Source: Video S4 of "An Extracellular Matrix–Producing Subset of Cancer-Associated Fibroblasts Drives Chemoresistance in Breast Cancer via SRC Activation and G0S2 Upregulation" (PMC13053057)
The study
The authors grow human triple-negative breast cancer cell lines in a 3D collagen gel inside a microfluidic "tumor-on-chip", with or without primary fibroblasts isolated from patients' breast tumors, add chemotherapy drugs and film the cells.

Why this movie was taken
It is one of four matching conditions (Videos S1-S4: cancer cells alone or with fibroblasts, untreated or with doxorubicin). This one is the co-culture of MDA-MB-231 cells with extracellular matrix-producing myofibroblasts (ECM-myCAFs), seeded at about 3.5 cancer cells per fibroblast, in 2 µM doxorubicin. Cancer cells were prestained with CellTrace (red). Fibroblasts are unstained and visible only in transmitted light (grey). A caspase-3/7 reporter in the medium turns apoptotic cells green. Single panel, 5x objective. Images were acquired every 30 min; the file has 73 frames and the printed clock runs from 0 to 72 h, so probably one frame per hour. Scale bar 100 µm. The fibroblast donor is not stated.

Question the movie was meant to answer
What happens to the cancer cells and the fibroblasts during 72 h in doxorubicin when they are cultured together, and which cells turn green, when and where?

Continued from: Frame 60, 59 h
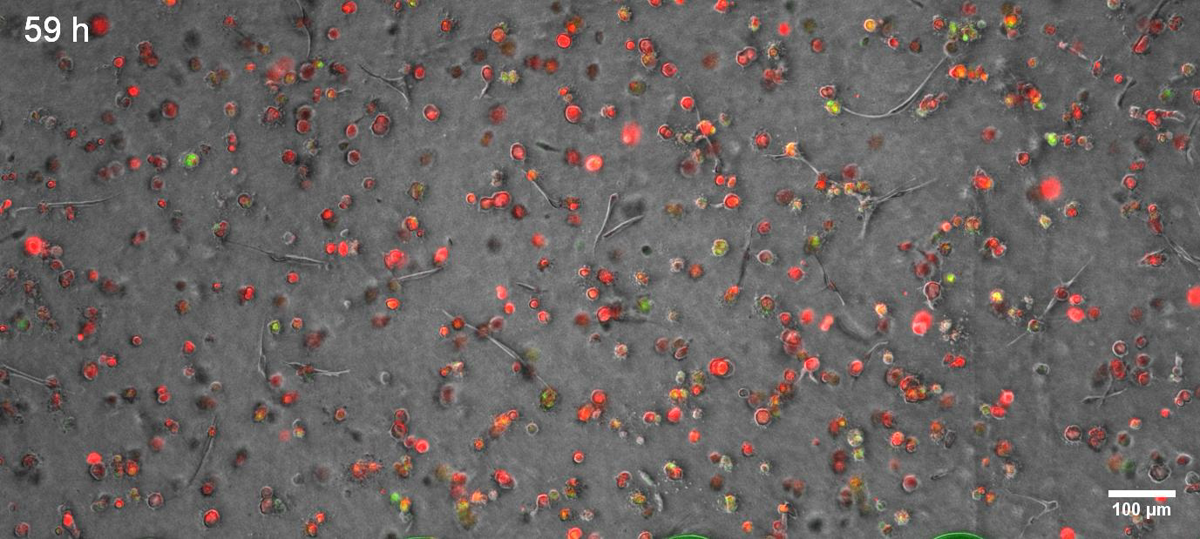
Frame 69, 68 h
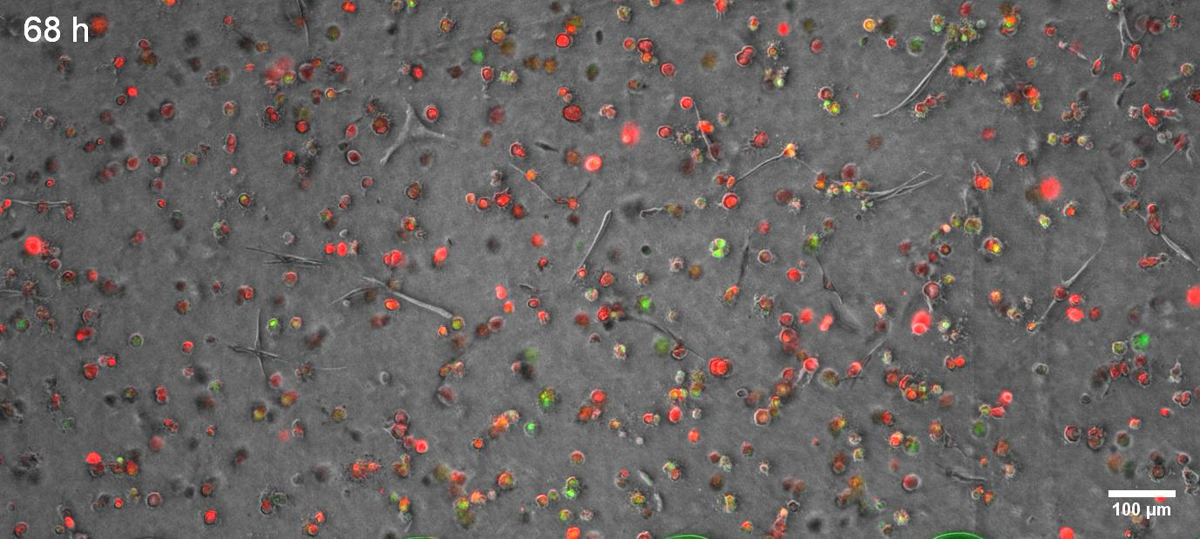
The fibroblasts still migrate after 68 h in doxorubicin, while more cancer cells pass through caspase-3/7 activation. The two central parallel arms part by 62 h, which supports two independent cells: one stays as a straight rod, whereas the other shifts away and shortens into a small oval by 66 h. Left of them, a fibroblast advances one end by 62 h and withdraws the other by 65 h, probably moving its body through protrusion and rear contraction. Another, higher in the gel, relocates about 60 µm and spreads into a three-armed shape by 68 h.

Rounding up alone does not mean death here. Toward the lower right, a fibroblast that had been a caspase-negative oval beside a cancer cell since about 38 h sends out processes again from 64-66 h. By contrast, the dark spindle that carried faint caspase signal at 57-58 h does not change shape at all. No further fibroblast turns clearly positive in this interval.

Caspase signals differ widely in duration. The central positive brightens by 60 h and remains strong, whereas a left-hand one disappears between 64 and 65 h and one at upper right between 66 and 68 h, probably by leakage. Near the right edge, a CellTrace-labelled cell dims, then becomes strongly positive and diffuse at 65 h, suggesting an abrupt death programme. Many cancer cells remain round and negative, so the response is still incomplete.

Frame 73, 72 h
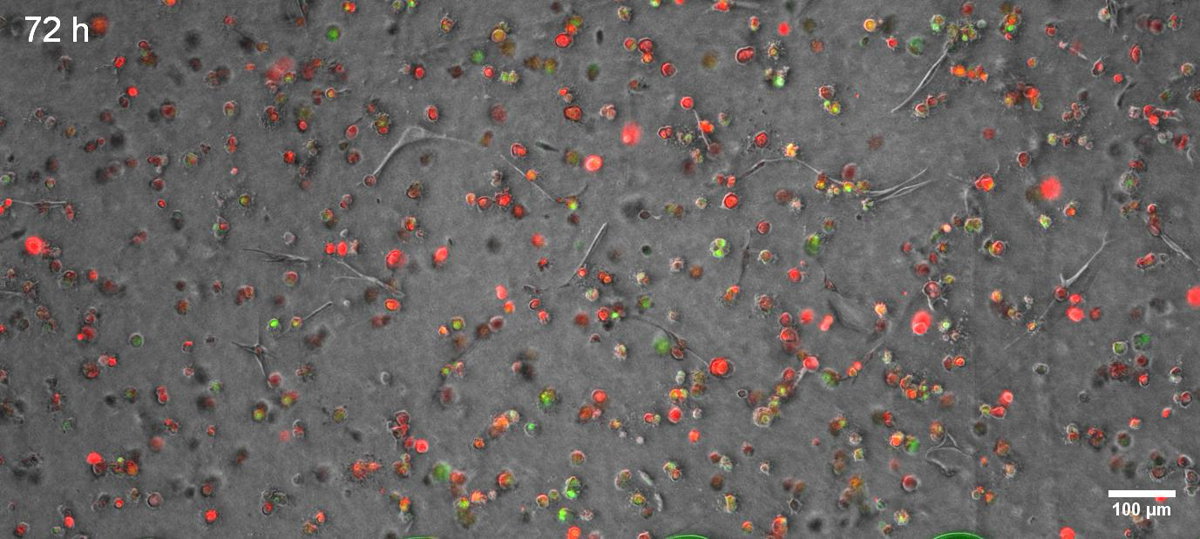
At 72 h the surviving fibroblasts still have working motility machinery, while cancer cells keep dying singly. High in the left half, the three-armed fibroblast pulls into an arch and sends a thin process toward a cancer-cell group. Below it, another withdraws its right end by roughly 85 µm as its body shifts left, again suggesting protrusion coupled to rear contraction. Toward the lower right, the fibroblast that began to re-extend at 64-66 h now spans several cell widths with arched processes, so its long rounded phase was reversible.

In the right-hand gel, one round caspase-positive body loses signal abruptly between 70 and 71 h, while a granular cell weakly turns on by 72 h. A new positive also appears near the lower edge. Lower right, a CellTrace-labelled cell becomes pale and ragged by 71 h without clear reporter signal, so membrane failure may be escaping detection.

Overall, doxorubicin is followed by asynchronous cancer-cell death, with positives both near and away from fibroblasts. About 40% of the cancer cells labelled at the start carry reporter signal at 72 h and nearly 60% have carried it at some time; the rest may be arrested, resistant or dead without a detected pulse. A few fibroblasts died along the way, two of them convincingly with caspase signal in their own bodies, but most persist. Whether fibroblasts protect cancer cells requires the matching conditions.

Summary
Doxorubicin damages topoisomerase II-bound DNA, and each MDA-MB-231 cell then arrests, survives or dies on its own schedule, while most ECM-myCAFs keep exploring the shared collagen. At 0 h the cancer cells are round and CellTrace-bright, with two caspase-3/7 positives. About 8% of them have been positive by 23 h, a third by 50 h and nearly 60% by 72 h, when about 40% carry signal. This late, gradual onset agrees with earlier work in the same kind of chip, where 1 µM doxorubicin raised death only after about 20 h (PMC8034728). Cancer cells hardly move or elongate, but they also stay mostly round in the untreated videos, so roundness is not a drug effect. Size is more telling: the labelled cells shrink from about 18 to 15-16 µm here, whereas untreated ones grow from about 20 to 24 µm. CellTrace dims in the untreated videos too, so dimming alone does not show death.

The fibroblasts extend, retract and repolarise within hours from 0 to 72 h, and one rounded for about a day spreads again from 64-66 h. Their actin and adhesion machinery therefore survives 2 µM drug in most cells. This is not a general property of fibroblasts: in the matching fibroblast-only videos, one donor's cells mostly stay extended whereas another's are largely rounded by 48 h. These fibroblasts resemble the tolerant donor, though their donor is not stated.

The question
The movie answers most of it. Cells that turn green are mainly CellTrace-labelled cancer cells, scattered both near fibroblasts and away from them, first singly and then steadily more often up to 72 h. A few fibroblasts die as well. A small one collapses at 20 h and is caspase-positive at 21-29 h, and a large arched one snaps back at 36 h and is positive along its body at about 38-43 h; two more, near the right edge at 31-35 h and in the central gel at 57-58 h, are probable from weaker signal. Most fibroblasts remain extended and motile at 72 h.

The other conditions suggest, but do not prove, protection. By the same measure, 71% of cancer cells become positive in doxorubicin without fibroblasts against 57% here, and the difference is already present at 23 h (20% against 8%). Untreated cells reach 9% alone and 24% with fibroblasts, so the drug-dependent excess is roughly halved by co-culture. This rests on one field per condition with unknown display scaling. In earlier chip experiments, breast CAFs also blocked doxorubicin-dependent death of MDA-MB-231 cells and slightly raised basal death (PMC8034728).

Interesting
First, caspase signal lasts from a few hours to more than a day, so a snapshot misses deaths. Of cells that turn on before 48 h, roughly a quarter lose the signal within 3 h and nearly half keep it for 24 h or more. In one mid-gel cancer cell, reporter and most of the remaining CellTrace vanish in the same hour, which suggests membrane rupture. I am confident of the variation, less of the cause. Single-cell tracking with a membrane-integrity dye would test it.

Second, some cancer cells become pale or granular without detected caspase signal, including one by 34 h and another by 71 h. This could be caspase-independent death, a missed pulse or weak reporter entry. Confidence is moderate. Pan-caspase, necroptosis and ferroptosis inhibitors, with faster imaging, would separate these.

Third, the clearest fibroblast deaths share an order: processes are lost within an hour, caspase signal appears one to two hours later, and the body then stops moving. Loss of adhesion may be a trigger or an early result of damage; confidence is moderate for the order, low for the cause. Labelled fibroblasts from tolerant and sensitive donors, with focal-adhesion and DNA-damage reporters, would distinguish these. Fibroblasts that survive repeatedly touch cancer cells without dragging them, and one contacted, already ragged cell still activates caspase-3/7 by 26 h, so any protection probably depends on more than contact. Conditioned medium and contact-tracked survival analysis would test this.

